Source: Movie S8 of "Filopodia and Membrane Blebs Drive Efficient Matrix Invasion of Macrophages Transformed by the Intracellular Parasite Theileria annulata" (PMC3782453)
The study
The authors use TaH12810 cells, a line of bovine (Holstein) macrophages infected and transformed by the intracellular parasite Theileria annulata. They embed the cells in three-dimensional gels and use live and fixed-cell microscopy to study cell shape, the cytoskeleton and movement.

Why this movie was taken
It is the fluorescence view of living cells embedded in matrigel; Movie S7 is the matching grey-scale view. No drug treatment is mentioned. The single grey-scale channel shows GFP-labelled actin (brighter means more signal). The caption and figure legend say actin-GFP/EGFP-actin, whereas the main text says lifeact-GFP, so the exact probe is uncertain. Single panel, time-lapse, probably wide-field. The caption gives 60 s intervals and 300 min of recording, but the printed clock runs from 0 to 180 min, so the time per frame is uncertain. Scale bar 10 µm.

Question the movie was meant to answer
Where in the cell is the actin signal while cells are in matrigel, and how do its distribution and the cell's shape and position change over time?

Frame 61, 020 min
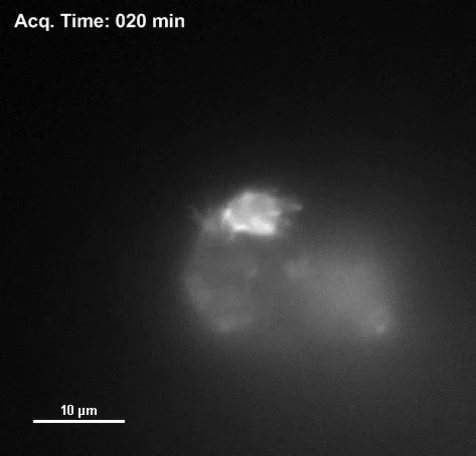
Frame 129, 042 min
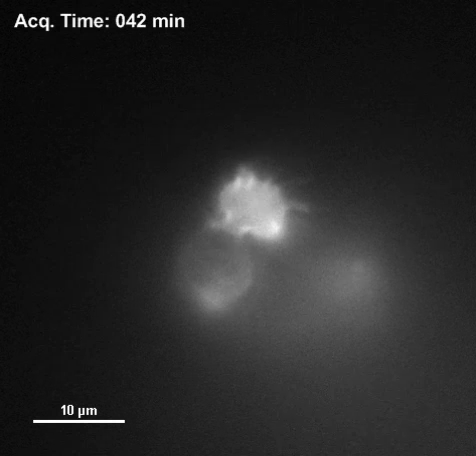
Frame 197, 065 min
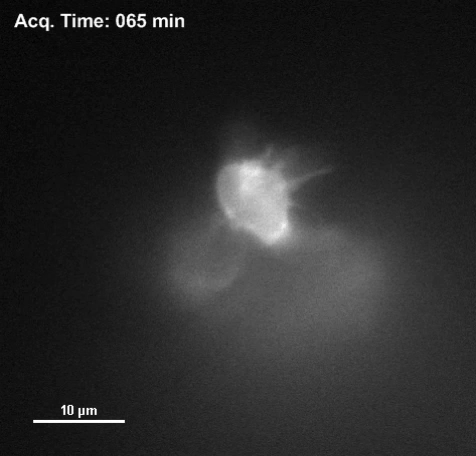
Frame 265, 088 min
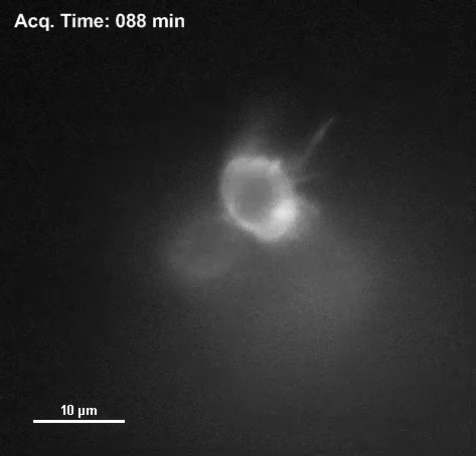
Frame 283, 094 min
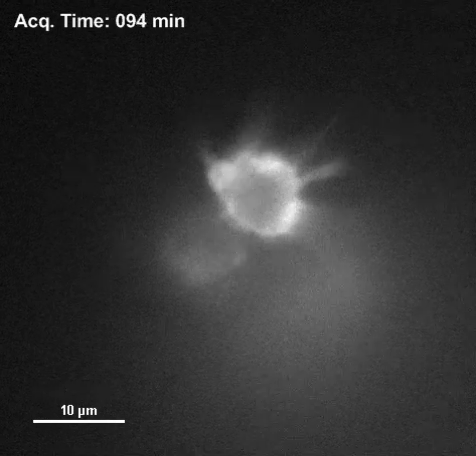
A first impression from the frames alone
The cell builds a large organelle-free front and holds it for over half an hour before moving its bulk in. Frames: the cap fills out by 42 min and keeps enlarging, while its centre stays filled with signal until about 76 min; the rear lobe persists. The notes on the matching transmitted-light movie put the first granules in the front at 79-82 min. Inference: inflation and cargo transfer are separate steps with different triggers, so the delay could reflect waist widening, pressure build-up, matrix digestion or a nuclear-deformation checkpoint. Established: confined cells can use pressure-driven or actin-driven protrusions and the nucleus is often rate-limiting, but a long-held, granule-free front is not explained by the background.

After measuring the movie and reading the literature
Parasitised macrophage builds its front before moving in
In 2 of 2 completed passages, a parasite-transformed macrophage in gel first grew an actin-filled front beyond a narrow neck, and only about 35 minutes later (15-20 in the other cell) did a round body, probably the nucleus, move in; the source paper already describes this order, but not the delay.

A rounded macrophage crossing a dense gel has to open a space and then bring its bulk, chiefly its nucleus, through the opening. The first reader noticed that this cell builds its front well before moving in. That holds in 2 of 2 completed passages I could follow. Of 4 fronts followed, however, 2 never led to passage, and nothing in these movies tests the cause of the delay: there is no DNA label, no 3D and no timed inhibitor.

The transmitted-light twin shows the same cell on the same clock. Spiky actin is there from the start. By about 40 min it has filled out into a rounded lobe joined to the body by a narrow neck. The lobe grows from about 45 to 65 µm2 by 60-70 min and then barely changes until 78 min. Its interior looks smooth, with more actin signal in the centre than at the rim. At 74-75 min a faint round outline appears just beyond the neck. It is plain by 79-81 min, about 3 µm across, and reaches about 6 µm at 95 min and 8 µm at 120 min (by eye). The centre-to-rim actin ratio falls from 1.18 to 0.83 while the rim is nearly constant, which bleaching or focus loss would not do. The pause is about 35 min.

Some measurements did not help. An automatic texture score missed the disc until about 97 min, and the actin ratio drops below 1 only at about 86 min. 'Organelle-free' is too strong: one plane shows no visible granules. 'Holds' is loose, since the lobe grew for much of the time. The disc is probably the nucleus, because the paper's fixed cells show a DNA-free front first.

In Movies S11/S12 a daughter cell repeats the order with a pause of only 15-20 min. Its mother kept a cap for about 81 min, never passed, and apparently divided. In S9/S10 a front persists for 73 min without completed passage; that probe's identity is disputed.

The biology is largely in the source, the nearest known paper. The authors write that cells expand protrusions 'until large enough to accommodate the nucleus', draw the sequence in Figure 5F, and report that under Rho-kinase inhibition protrusions form but the nucleus fails to pass. Similar ordering is known in cancer cells and dendritic cells.

What remains is small: the delay was not timed, the published stills of this cell skip from 15 to 85 min, and in one cell the neck stayed near 3 µm, weakly against waist widening as the trigger.

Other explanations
1. Focus or overlap artefact (organelles present but invisible, or lobe out of plane): about 7%. Against: lobe edges and spikes are sharp in S7, the disc starts small at the neck and enlarges, and the actin centre dims at the same time. For: single-plane wide-field, so centrosome, vesicles or ER could be in the front from the start. The wording should be 'free of visible granules in one plane'.

2. The front lobe belongs to another cell: about 2%. Against: continuous neck, and the rear shrinks as the front fills.

The next four are candidate mechanisms within the best explanation and may overlap.

3. Pressure-driven bleb inflation as the main mode of lobe growth: about 10%. Against: lobe much brighter in actin than the rear. For: EGFP-actin also reports G-actin, the probe is uncertain, and the authors report blebs expanding the matrix.

4. Waist widening as trigger: about 10%. Against: neck about 2.7-3.5 µm throughout; hand estimate in 2D only.

5. Local proteolysis or a nuclear-deformation checkpoint: cannot tell; untested.

6. A central actin pool that dilates the path, as in dendritic cells: about 15%. For: filled actin centre ahead of the body that dims on entry. Against: a rounded lobe in wide-field is brightest in its middle anyway, and no separate pool is resolved.

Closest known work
Nearest: PMC3782453 (source, opened in full): same cells, same order of events, same proposed role of the nucleus. Left as new: only the timing (about 35 and 15-20 min, n = 2), the dimming of the actin centre as the disc enters, and a hand-measured constant neck.
PMC12307229 (opened, passages): dendritic cells in dense surroundings position the nucleus behind and assemble a central F-actin pool between front and nucleus that dilates the path. Same: actin-rich region ahead of the nucleus. Differs: a resolved pool with perturbations, fast leukocytes, collagen/agarose, no parasite.
PMC6175826 (opened, passages): cancer-cell protrusions lengthen and widen in cycles, then cells migrate once channels are several µm wide; Rho contractility is needed for migration, not protrusivity. Differs: invadopodia, not a rounded lobe.
PMC4796365 (opened, passages): dendritic cells in constrictions; front entry causes no slowdown, nuclear engagement does below 3 µm; perinuclear Arp2/3 actin. Differs: microchannels.
PMC9498339 (opened, passages): perforation size threshold before cancer cells invade through basement membrane.
PMC2987823 (opened, passages): infected H7 macrophages, ROCK-dependent polarised blebs in collagen and Matrigel; no front/nucleus timing in the passages read.
PMC11338266 (seen in search only, not opened): nuclear transit in soft hydrogel channels.

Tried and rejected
Transmitted-light texture inside the mask as an automatic entry marker: missed the visible dome for about 15-20 min. A first granularity score was too noisy, scattering between 3 and 11 with no step at entry. Bleaching as the cause of core dimming: rejected, since the rim fell about 8% while the core fell about a third. Repeated frames: one image is shown about three times, which changes effective sampling but not the clock. Fixed delay: not supported (35 versus 15-20 min, and 2 of 4 fronts without passage). Literature searches for pseudopod-first nuclear passage gave no Theileria study beyond the source and PMC2987823 on this step. S14 and S6 were not opened (limit of five movies); only figure stills were seen.

